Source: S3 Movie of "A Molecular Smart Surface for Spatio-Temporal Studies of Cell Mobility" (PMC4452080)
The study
The authors make gold-coated glass surfaces whose chemistry can be changed while cells are attached. Swiss albino 3T3 mouse fibroblasts are seeded on printed, fibronectin-coated islands; the surrounding layer (ethylene glycol plus hydroquinone groups) is designed to resist cell attachment. A brief voltage pulse then lets an RGD peptide, an integrin ligand, be coupled to that surrounding layer. Linear RGD and cyclic RGD (higher integrin affinity) are compared.

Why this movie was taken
It is the cyclic RGD case, with the peptide added while the cells were already on their islands (2% density according to the text). It is a single greyscale transmitted-light view with no fluorescent markers; four circular islands are in the field. The circles are probably 160 µm across, as in the companion movies. Imaging was reportedly as for S2 Movie: started 4 h after peptide coupling, one frame every 5 min for 3 days. The file has about 419 distinct frames, so the exact interval or duration is uncertain. No clock or scale bar is visible.

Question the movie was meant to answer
How do cells on the islands behave over time once the surrounding surface carries cyclic RGD?

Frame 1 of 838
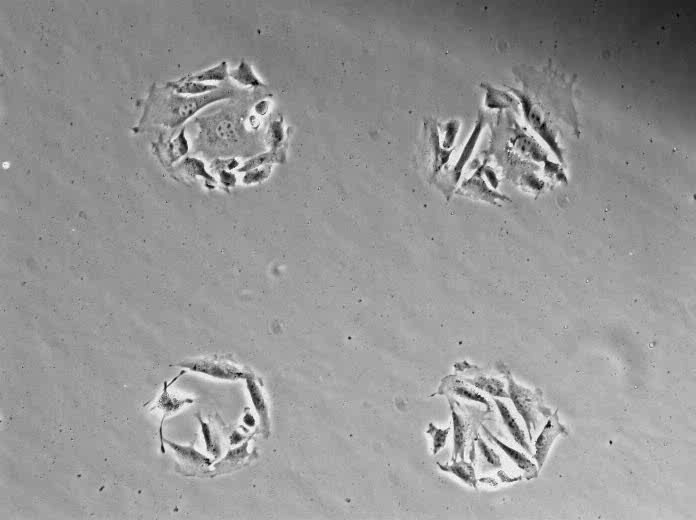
These 3T3 fibroblasts are crawling cells held on four adhesive islands. Each cell grips the printed fibronectin through integrins, which cluster into focal adhesions and link to contractile actin. A fibroblast normally migrates by pushing out a lamellipodium through actin polymerisation, anchoring it with new adhesions, then pulling up its rear with myosin. On the original ethylene glycol layer a protrusion should find nothing to hold and retract, so the island edge acts as a fence. Cyclic RGD, now coupled outside, gives integrins a foothold there, and the experiment asks whether and when the cells cross.

At this point, reportedly about 4 h after coupling, the cells are well spread but still essentially on their islands, with the ground between islands empty. Many are spindle-shaped and packed side by side; others curve along the rim, most clearly in the sparse lower-left colony with its open centre, as expected of cells that still sense an adhesive boundary. The fence may already be giving way: the upper-right colony sends a broad, thin lamella beyond the roughly circular outline, and short processes poke out elsewhere. These are probably early probes of the RGD surface, although one frame cannot show whether they will hold or retract.

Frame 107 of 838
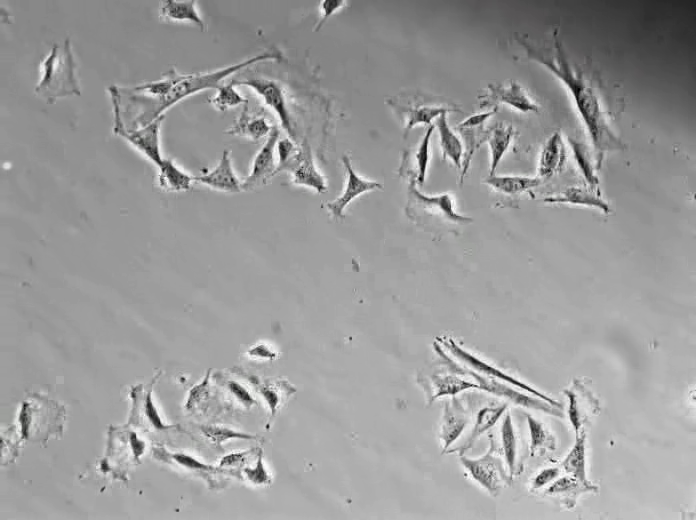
The fibroblasts are now crossing the island borders, so the surrounding surface gives them enough grip to pull against: about 40% of the cell-covered area lies beyond the original circles, against about 2% at the start. The broad lamella on the upper-right colony answers the earlier doubt: it held, and the large cell behind it has shifted outward and stretched along the colony's outer flank. A cell at the lower right of the upper-left colony first reached out while still joined to its neighbours, then broke free and now stands alone with three pointed processes. This suggests that new integrin adhesions hold the front while myosin contraction frees the rear.

The cells are proliferating too. On the lower-left island, one cell rounded at the very start, left thin retraction fibres at its old anchor points, pinched in two within the first seventh of the interval, and both daughters flattened.

Escape is uneven. Two cells left the top of the upper-left colony early, whereas the lower-left colony kept its circular rim for about half the interval before loosening and releasing a cell. Others entered from outside the field, probably from neighbouring islands. Cells leave even as the upper-left island's centre opens up, so crowding alone does not explain the exit; contact repulsion may contribute.

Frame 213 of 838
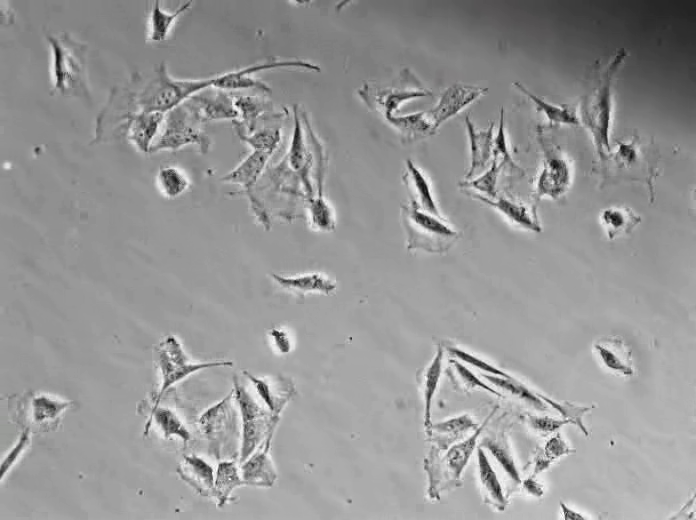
The upper-right island is losing its hold as a unit: its fibroblasts have split into small groups and singles, consistent with traction on cyclic RGD competing with fibronectin and cell–cell contacts. Mitosis also loosens its edge. The long flank cell abruptly withdrew both ends, rounded, divided into two touching spheres and re-spread as daughters close to a neighbour, so its retraction was a mitotic pause. A broad cell nearby also rounded and cleaved into two spheres, but these drew back together and flattened as apparently one cell. Cytokinesis probably failed there, although one daughter sliding under the other could look alike.

Escape is reversible. The three-pointed cell freed earlier drifted back to the upper-left colony's corner, after which a cell from that pair (perhaps the same one) crawled into the open ground, where it is now elongated. The upper-left colony's lower rim has also emptied as cells regrouped on its other sides, so the printed edge guides them less.

The lower-right colony stays the most cohesive, its parallel cells still lining one edge, although one cell has left it.

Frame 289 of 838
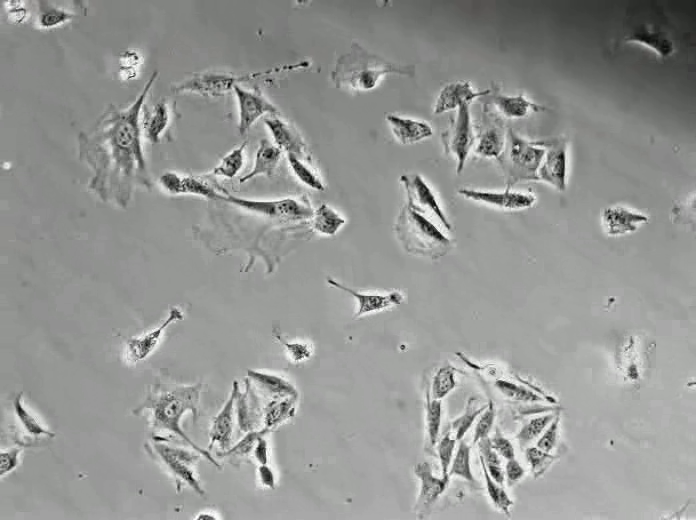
The lower-right colony is now clearly proliferating. Several cells along its lower side rounded up, cleaved into paired small bodies and re-spread, filling much of the open centre. The added cells stay largely within the old outline, so crowding has not yet forced an exodus; fibronectin and neighbour contacts probably still hold them. Two cells in the lower-left colony also divided.

Elsewhere, traction outside the islands continues. One lower-left cell crawled into the gap above its colony and another left below, while one of the upper-right flank cells detached outward. Return also recurs: the isolated cell beneath the upper-left colony rounded, then reappeared as two abutting bodies, so it probably divided as it joined a chain along the lower side, where a broad lamella extends outward. The long process on top has become beaded, probably a failing tail.

One right-hand single rounded, turned pale and drew out into two bodies. Division is the likeliest reading, although a dying cell can also turn pale and break up. A lobed, rounded cell at the upper left could likewise be dividing or dying.

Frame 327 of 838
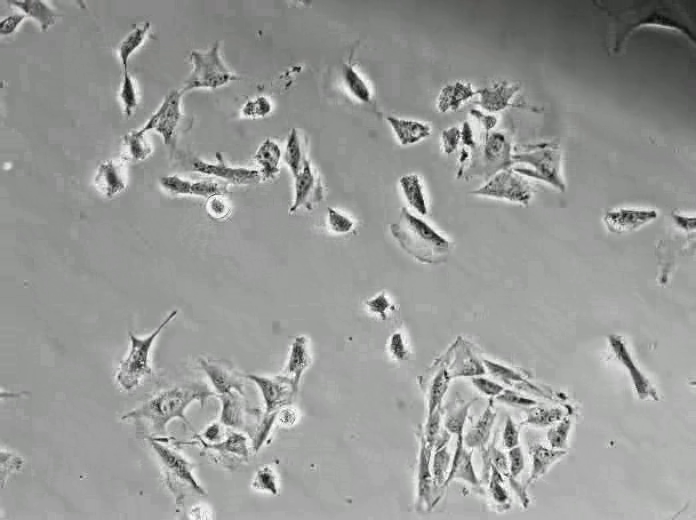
A wave of mitosis is now remaking the upper-left colony and its surroundings. The huge flank cell narrowed, withdrew its lamella, rounded and split into two daughters. Several neighbours rounded, and small pairs took their place. The broad lamella reaching outward held its ground, then retracted quickly late in the interval as its cell became a bright sphere, probably entering mitosis. Dividing cells generally dismantle integrin adhesions in order to round up (PMC9106588), so the retraction need not mean that the RGD surface failed.

The isolated cell between the colonies also divided, and both daughters re-spread and separated where they were. Cyclic RGD therefore supports division and reattachment as well as crawling, so escapees can colonise the open ground. Such close timing may reflect shared seeding history.

Earlier divisions are resolving. The lobed upper-left cell parted into two daughters joined by a thread. The right-hand single's two bodies also stayed linked by a thin bridge, then drew together into a two-lobed spindle, so that cell was dividing and not dying. The beaded tail broke up and was left behind as its cell moved off.

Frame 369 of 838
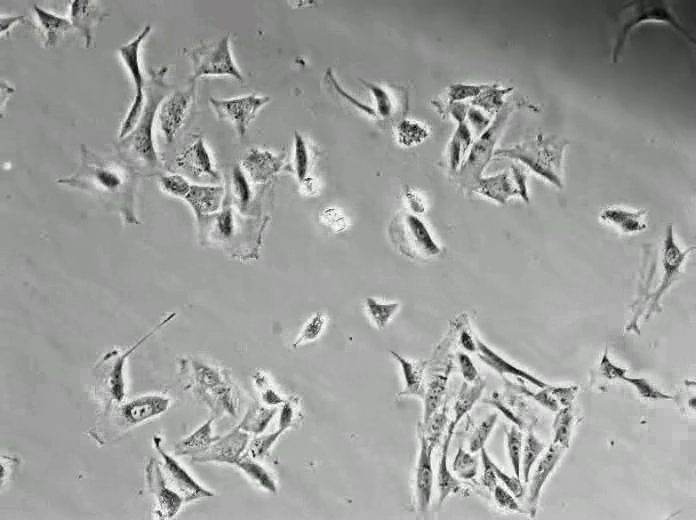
The daughters of the recent mitoses are re-adhering and spreading, which rebuilds the upper-left colony's outward reach. The bright sphere on its lower side split into two, confirming mitosis, and the pair flattened quickly. A broad lamella again extends over the same outer ground, so the earlier retraction was a mitotic pause and not a failure of the RGD surface. The rounded cell on the colony's left has also spread into a thin, multi-armed shape. In open ground outside the upper-right colony, a single rounded, pinched in two and re-spread as an abutting pair.

Traction is still setting cells free. At the lower-left colony, one cell pulled outward on a thinning tail until it released and now stands alone. Nearby, another cell's body retreats while the tip of its long process stays fixed, so that adhesion is outlasting the pull on it. Traffic also runs inward: the lower daughter of the isolated cell crawled to the lower-right colony's flank. That colony remains cohesive, its edge cells stretched between corners as if under contractile tension.

The teardrop cell beside the upper-left colony rounded and has just pinched into two lobes, so it is probably dividing.

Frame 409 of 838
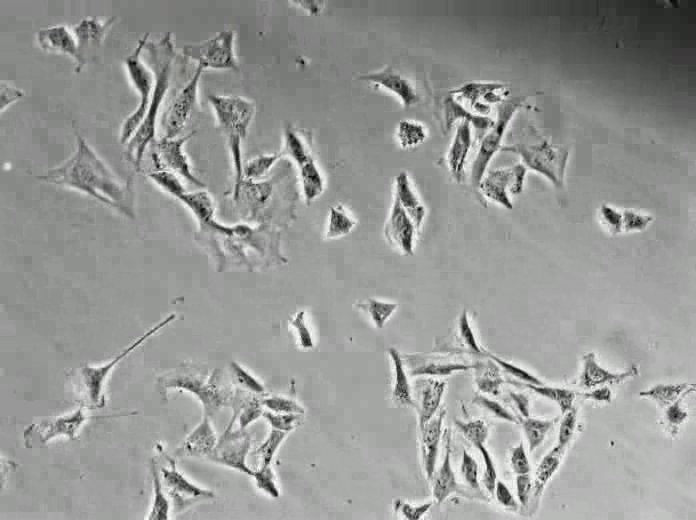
Mitosis is now running through the scattered cells between the colonies. The teardrop's two lobes drew close and flattened as a small triangular unit. A cell against the spindle at the upper-left colony's right side, and another against the large lamella-bearing cell between the upper colonies, each rounded, split and flattened as two small daughters beside their neighbour. The single below the teardrop rounded for about a third of the interval, then showed two dark bodies, which stretched out end to end as one slender spindle. Renewed integrin adhesion and a relaxing cortex probably drive the flattening, while sisters stay pressed together or still joined.

Contact also steers movement. Between the upper colonies, a fibroblast touched a compact dark cell, let go and moved away, consistent with contact inhibition of locomotion. In contrast, the elongated right-hand single crawled to the lower-right colony's upper corner, rounded briefly and re-spread there.

The upper-left lamella now fans farther outward below a curved chain of cells. At the lower left, one cell moves outward trailing a thin fibre, while its neighbour's anchored process stretches longer.

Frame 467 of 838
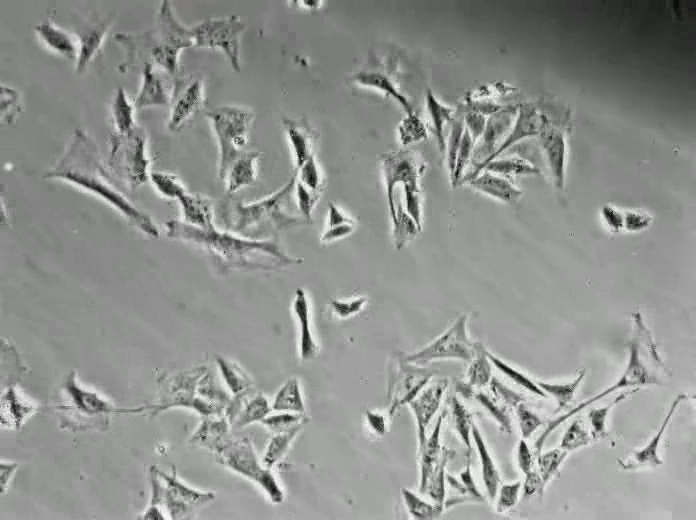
The upper-left colony is loosening into an open ring, its fibroblasts re-aiming rather than simply marching outward. The parallel spindles on its left shortened and separated. The lower lamella-bearing cell swung from a fan into a long band beside the rim, with a smooth, concave edge toward the colony and lamella outward. Such an edge probably marks contractile actin bundles strung between RGD adhesions.

Long processes are being resolved. At the lower left, the anchored process thinned, then its tip released and recoiled toward the body, while that cell keeps a fine link to the colony. Its outward-moving neighbour rounded, then re-spread farther out.

The lower-right colony, long the most cohesive, is also leaking: one corner cell pulled outward on a long tail, and a left-edge spindle moved just outside and compacted.

The triangular unit between the colonies now resolves into two cells without any new rounding, as the teardrop's daughters, long pressed together, peel apart.

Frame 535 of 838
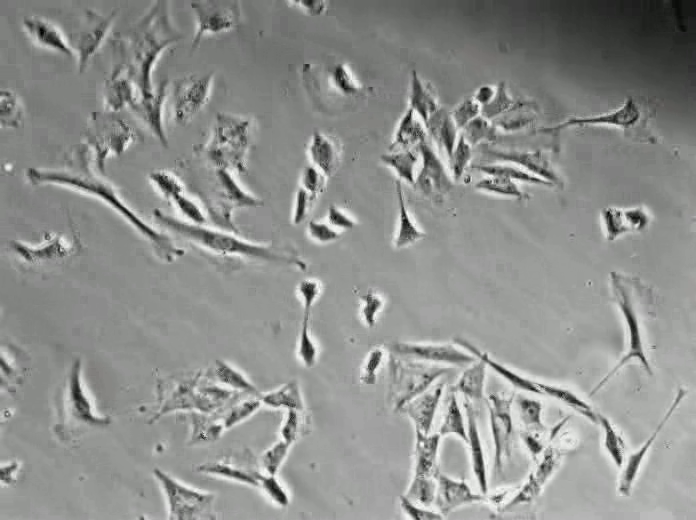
Traction outside the islands is now strong enough to pull cells off the upper-right colony while others rejoin it. A fibroblast on its outer flank sent a front into open ground, then became a broad-headed cell on a long tail: its front grips the RGD-bearing ground while the rear still clings. Beneath the colony, the close group split; its lower member trails a thin process, while its broad-lamella neighbour moved in against the colony. The compact dark cell also joined, as its former partner withdrew, spread into a disc, then repolarised away.

Lost links free other cells. The lower-left cell's fine tether beaded and broke up, leaving it crescent-shaped with its lamella outward, probably polarised for crawling. In contrast, the upper-left outer cells narrowed into spindles, so their lamellae were temporary.

At the lower-right flank, cells stretched into an outward chain. One neighbour rounded and became bright, perhaps entering mitosis or dying.

The slender spindle between the colonies has drawn out into two bodies on a thin strand, as expected of daughters whose connecting bridge has not yet been cut.

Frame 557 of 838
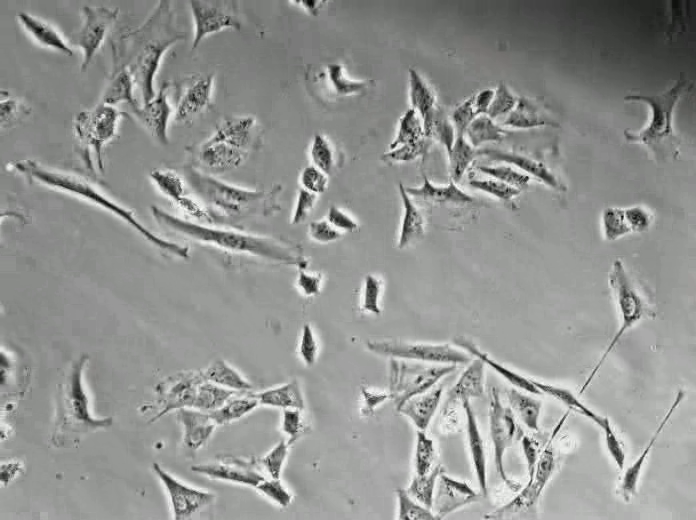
Escape at the upper-right colony has just completed: the long tail of the broad-headed fibroblast held for about half the interval, then let go abruptly. The cell shortened into a crescent, its concave rear toward the colony and its lamella outward. A sudden release suggests tension built until the rear adhesions failed while the front held on the RGD surface. Above the lower-right colony's outward chain, the forked single shows the stage before this: its body advanced away, pulling a long, straight fibre behind it.

The two-bodied spindle has now separated, its strand lost only at the end, roughly 7–14 h after its daughters cleaved, depending on the frame interval. Crawling apart probably snapped a bridge that had not been cut, since mechanical force can complete abscission in human fibroblasts (PMC5823655).

Meanwhile a cell far left crawled out of the field, whereas the small cell beside the lower-right colony moved down its flank, rounded and re-spread there. Beneath the upper-right colony, cells stretched into a concave arc, probably under contractile tension. The bright round cell at lower right has neither divided nor re-spread, so its fate stays open.

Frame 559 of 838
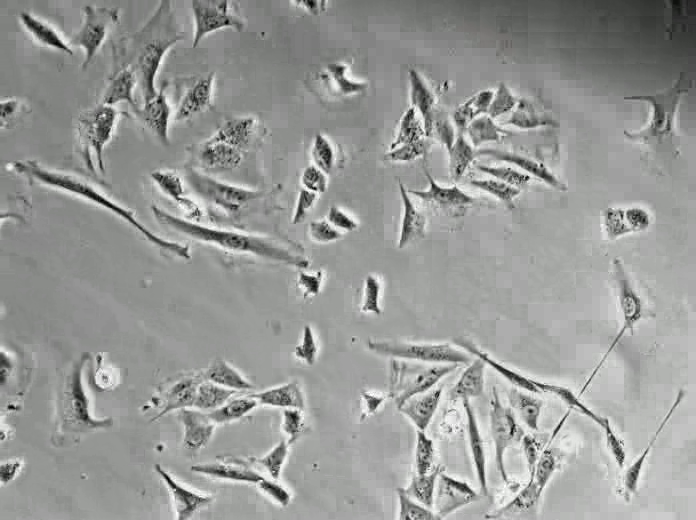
The fibroblasts barely moved over this very short step. The islands, the outward chain and the crescent-shaped cells keep their arrangement, and the forked single at the right still pulls on its long, straight fibre, so that rear attachment has not yet failed.

The one clear event is an arrival: a bright, round body now sits in the concave side of the lower-left crescent cell, where the ground was empty one step earlier. No cell rounded up there, and the crescent cell keeps its shape and outward lamella, so the newcomer is unlikely to be its daughter. It probably drifted in through the medium as a loosely attached or detached cell, either dying or mitotic. If it is alive, its integrins could engage the RGD surface and let it spread; continued rounding or drifting away would favour a dead or unattached cell.

The bright round cell at lower right remains unresolved, with coarser image compression here hiding fine detail.

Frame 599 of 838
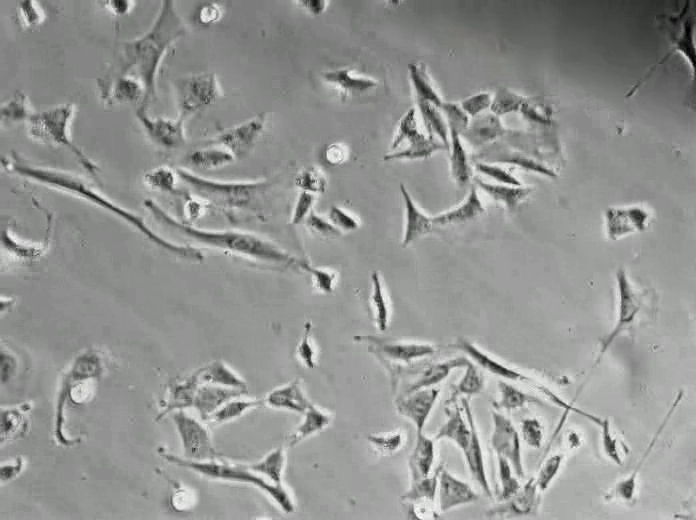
Several fibroblasts have let go of the surface and rounded, while others keep crawling outward on cyclic RGD. The forked cell below the lower-left colony balled up early, kept a thin retraction fibre and has not divided. Later, the top cell of the chain beside the upper-left colony and a branched cell above that colony became bright spheres. Mitosis is likely for these later two, though death is not excluded.

Rounding need not mean division. The small cell beside the lower-right colony touched it with a process, withdrew, rounded and quickly re-spread as apparently one cell. A bright, blebbed cell inside that colony also flattened, so it regained adhesion.

The upper-right escapee moved farther out, trailing a fibre, while the right-hand forked cell's fibre still holds. The lower-left crescent cell repolarised, drawing out a long tail. The round newcomer shifted with it but never spread, suggesting that it clings to that cell rather than to RGD.

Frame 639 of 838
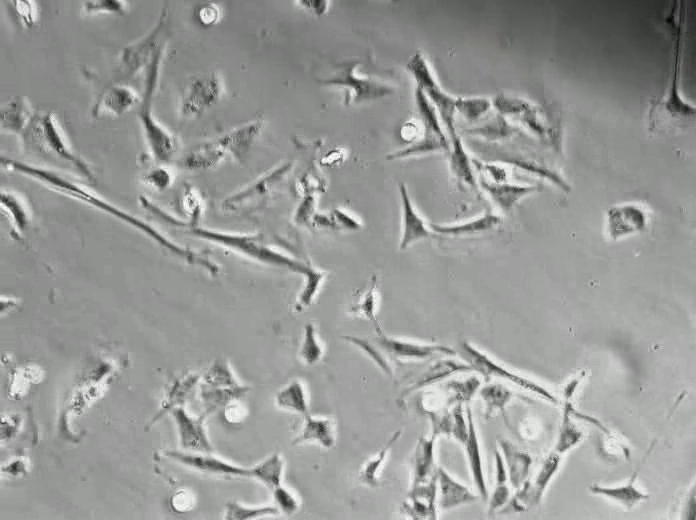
The tug-of-war in the right-hand forked fibroblast has ended at the front, not the rear. Its body drew out along the taut fibre, then the outer end let go late in the interval and the cell recoiled to the lower-right colony's edge. Contraction probably overcame its RGD adhesions while the rear anchor held. Front grip can still win elsewhere: the cell in the far upper-right corner advanced into open ground behind a lamella, pulling a long, straight tail.

Rounding is spreading. At the lower-left colony, a bridging cell balled up and its right-hand neighbours lost their link to the left. One cell in the upper-right colony, two inside the lower-right one and the outer cell of its chain also rounded. None has clearly divided.

The two earlier spheres at the upper left have still produced no clear daughters, and one has turned irregular. The forked cell below the lower-left colony is also still round, far longer than the earlier dividing cells were, which suggests stalled mitosis or lost adhesion, with death possible. The round newcomer lengthened into two lobes, blebbed vigorously and is now flattening along its host's tail, so it is probably a living, perhaps mitotic, cell that has begun to adhere.

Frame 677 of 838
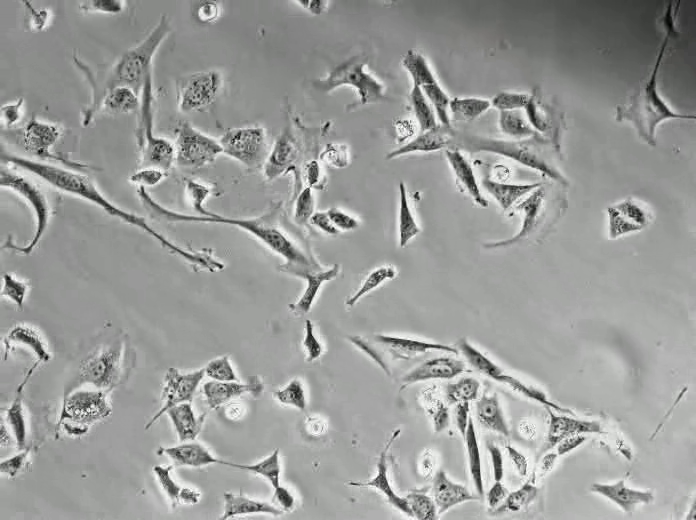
Contractile tension has split the two cells arched beneath the upper-right colony. Their link thinned to a straight thread and then failed; the left cell shortened to a wedge, while the right one became a crescent with its lamella outward. The small cell between the colonies also dropped its link to the lower-right colony and now points away, broad front first. At the far right, one cell's long fibre has thinned until only its anchored outer stretch is plain, so that anchor is outlasting a strong pull.

Long rounding is partly reversible. The sphere below the lower-left colony finally blebbed and re-spread, possibly as two cells, and a rounded cell in the upper-left colony flattened as apparently one. The newcomer beside the former crescent also flattened into a spread body packed with bright granules, so it has gripped the ground. In contrast, the sphere at the upper-right colony turned granular without spreading, and death is possible there. Two other cells newly rounded, one inside the lower-right colony and one between that colony and the lower-left one; their fates are open.

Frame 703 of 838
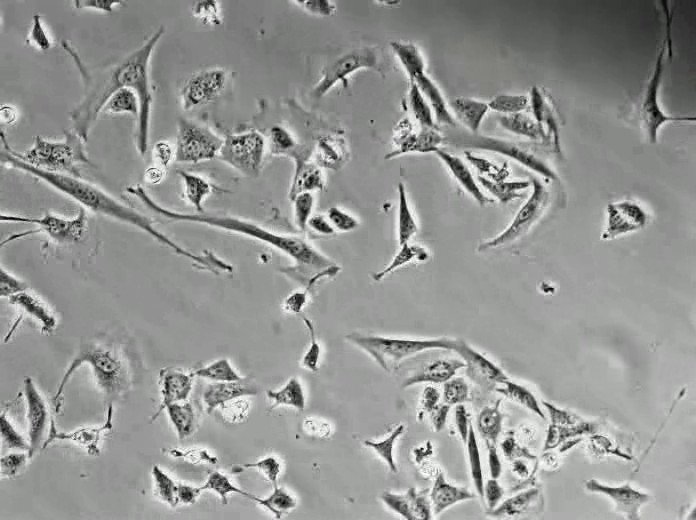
Fibroblasts at the lower-left colony are converting cell-to-cell tension into separation. In a touching pair outside it, the outer cell kept its lamella outward and advanced, drawing out a curved tail that has now separated from its neighbour. That neighbour, the granular newcomer, shrank into a thin, bright strand between two corners; its fate is unclear. At the left edge, another cell's tether thinned and snapped, and its stub recoiled into the body. Higher up, a former crescent crawled inward, spreading a thin front while two long tails still hold. At the far right, the long fibre can be followed to the cell below, so it is still anchored.

Mitosis continues inside the lower-right colony, where a rounded cell split into two dark bodies that began to flatten. The bright cell right of the lower-left colony elongated into two lobes, probably dividing.

Adhesion is also renewed by contact and re-spreading. The pear-shaped single reached the spindle beneath the upper-right colony and stayed attached, while a round cell within that colony became angular and probably re-spread. Two small neighbours in the upper-left colony rounded instead.

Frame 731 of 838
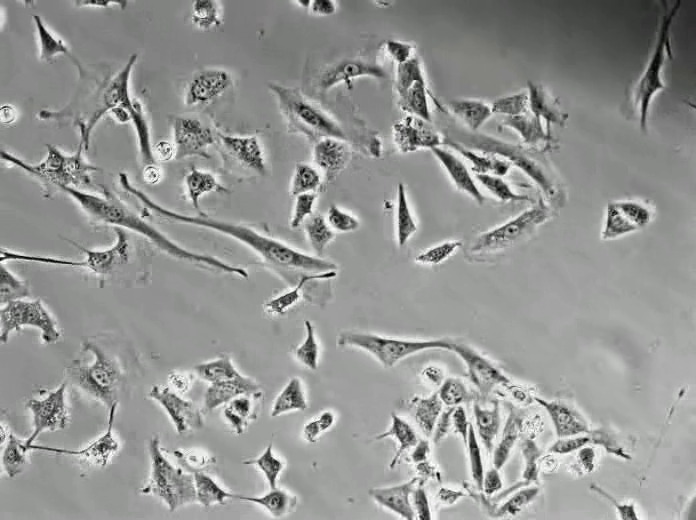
Rounded fibroblasts around the lower-left colony have now divided, so proliferation continues late in the movie despite the unresolved spheres elsewhere. The bright cell to its right resolved into two small, touching bodies, confirming division. Soon afterwards, the large round cell inside the colony, which had stayed round since it lost its bridge, gave way to two dark, re-adhering bodies. A neighbour on the colony's left drew in and rounded; its fate is open.

Tension is also breaking links. The former crescent's long left tail let go and recoiled into its body, while the spindle it bordered spread into a broad, multi-cornered cell. The thin, bright strand cell survived, compacting into a blebbed body held by taut arms. Between the colonies, the two small linked cells separated, and the far upper-right cell lost its side arm and became bipolar.

At the upper-left colony's right side, a compact cell spread into a large spindle reaching toward the upper-right colony, so adhesion can still build.

The pear-shaped single's attachment proved temporary; it rounded, released and re-spread nearby, apparently as one cell.

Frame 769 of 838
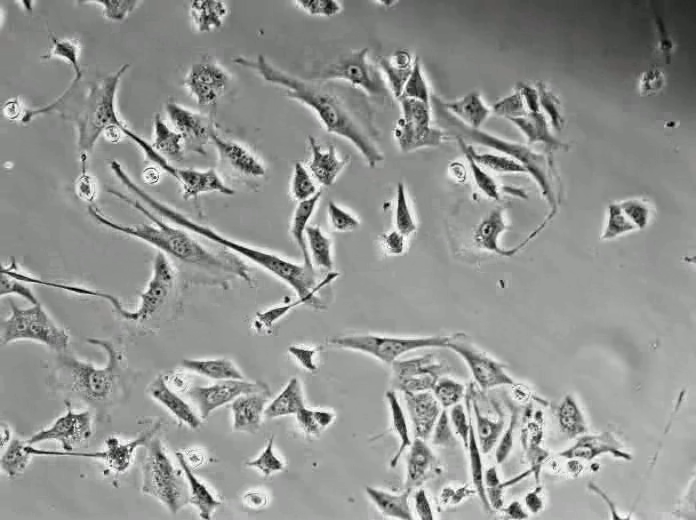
Fibroblasts are still crawling on the RGD surface, but their rear attachments keep several of them leashed. The large spindle beneath the upper-right colony rounded its nose into a broad lamella pointing into the gap, while its rear drew out into a long, curved tail still anchored near the colony's outer corner. A cell left of the upper-left spindles likewise advanced with lamella outward, lengthening its tether. Beside it, the lower spindle lost its extended shape, becoming a shorter, broader cell with a forked tail and a ragged front, while the multi-armed cell at its rear end contracted into a bright, round body.

Contraction dominates elsewhere. The far upper-right bipolar cell collapsed abruptly into a blebbed, granular mass and never re-spread, probably dying, although reversible collapse has occurred here before. Two cells in the upper-right colony and one below the lower-left colony also rounded; their fates are open.

Long-rounded cells can still recover: one of the two spheres in the upper-left colony blebbed and gave way to dark, spreading cell material, and the granular body at the upper-right colony apparently flattened against its neighbours. The two touching bodies beside the lower-left colony flattened against the triangular cell, as daughters would.

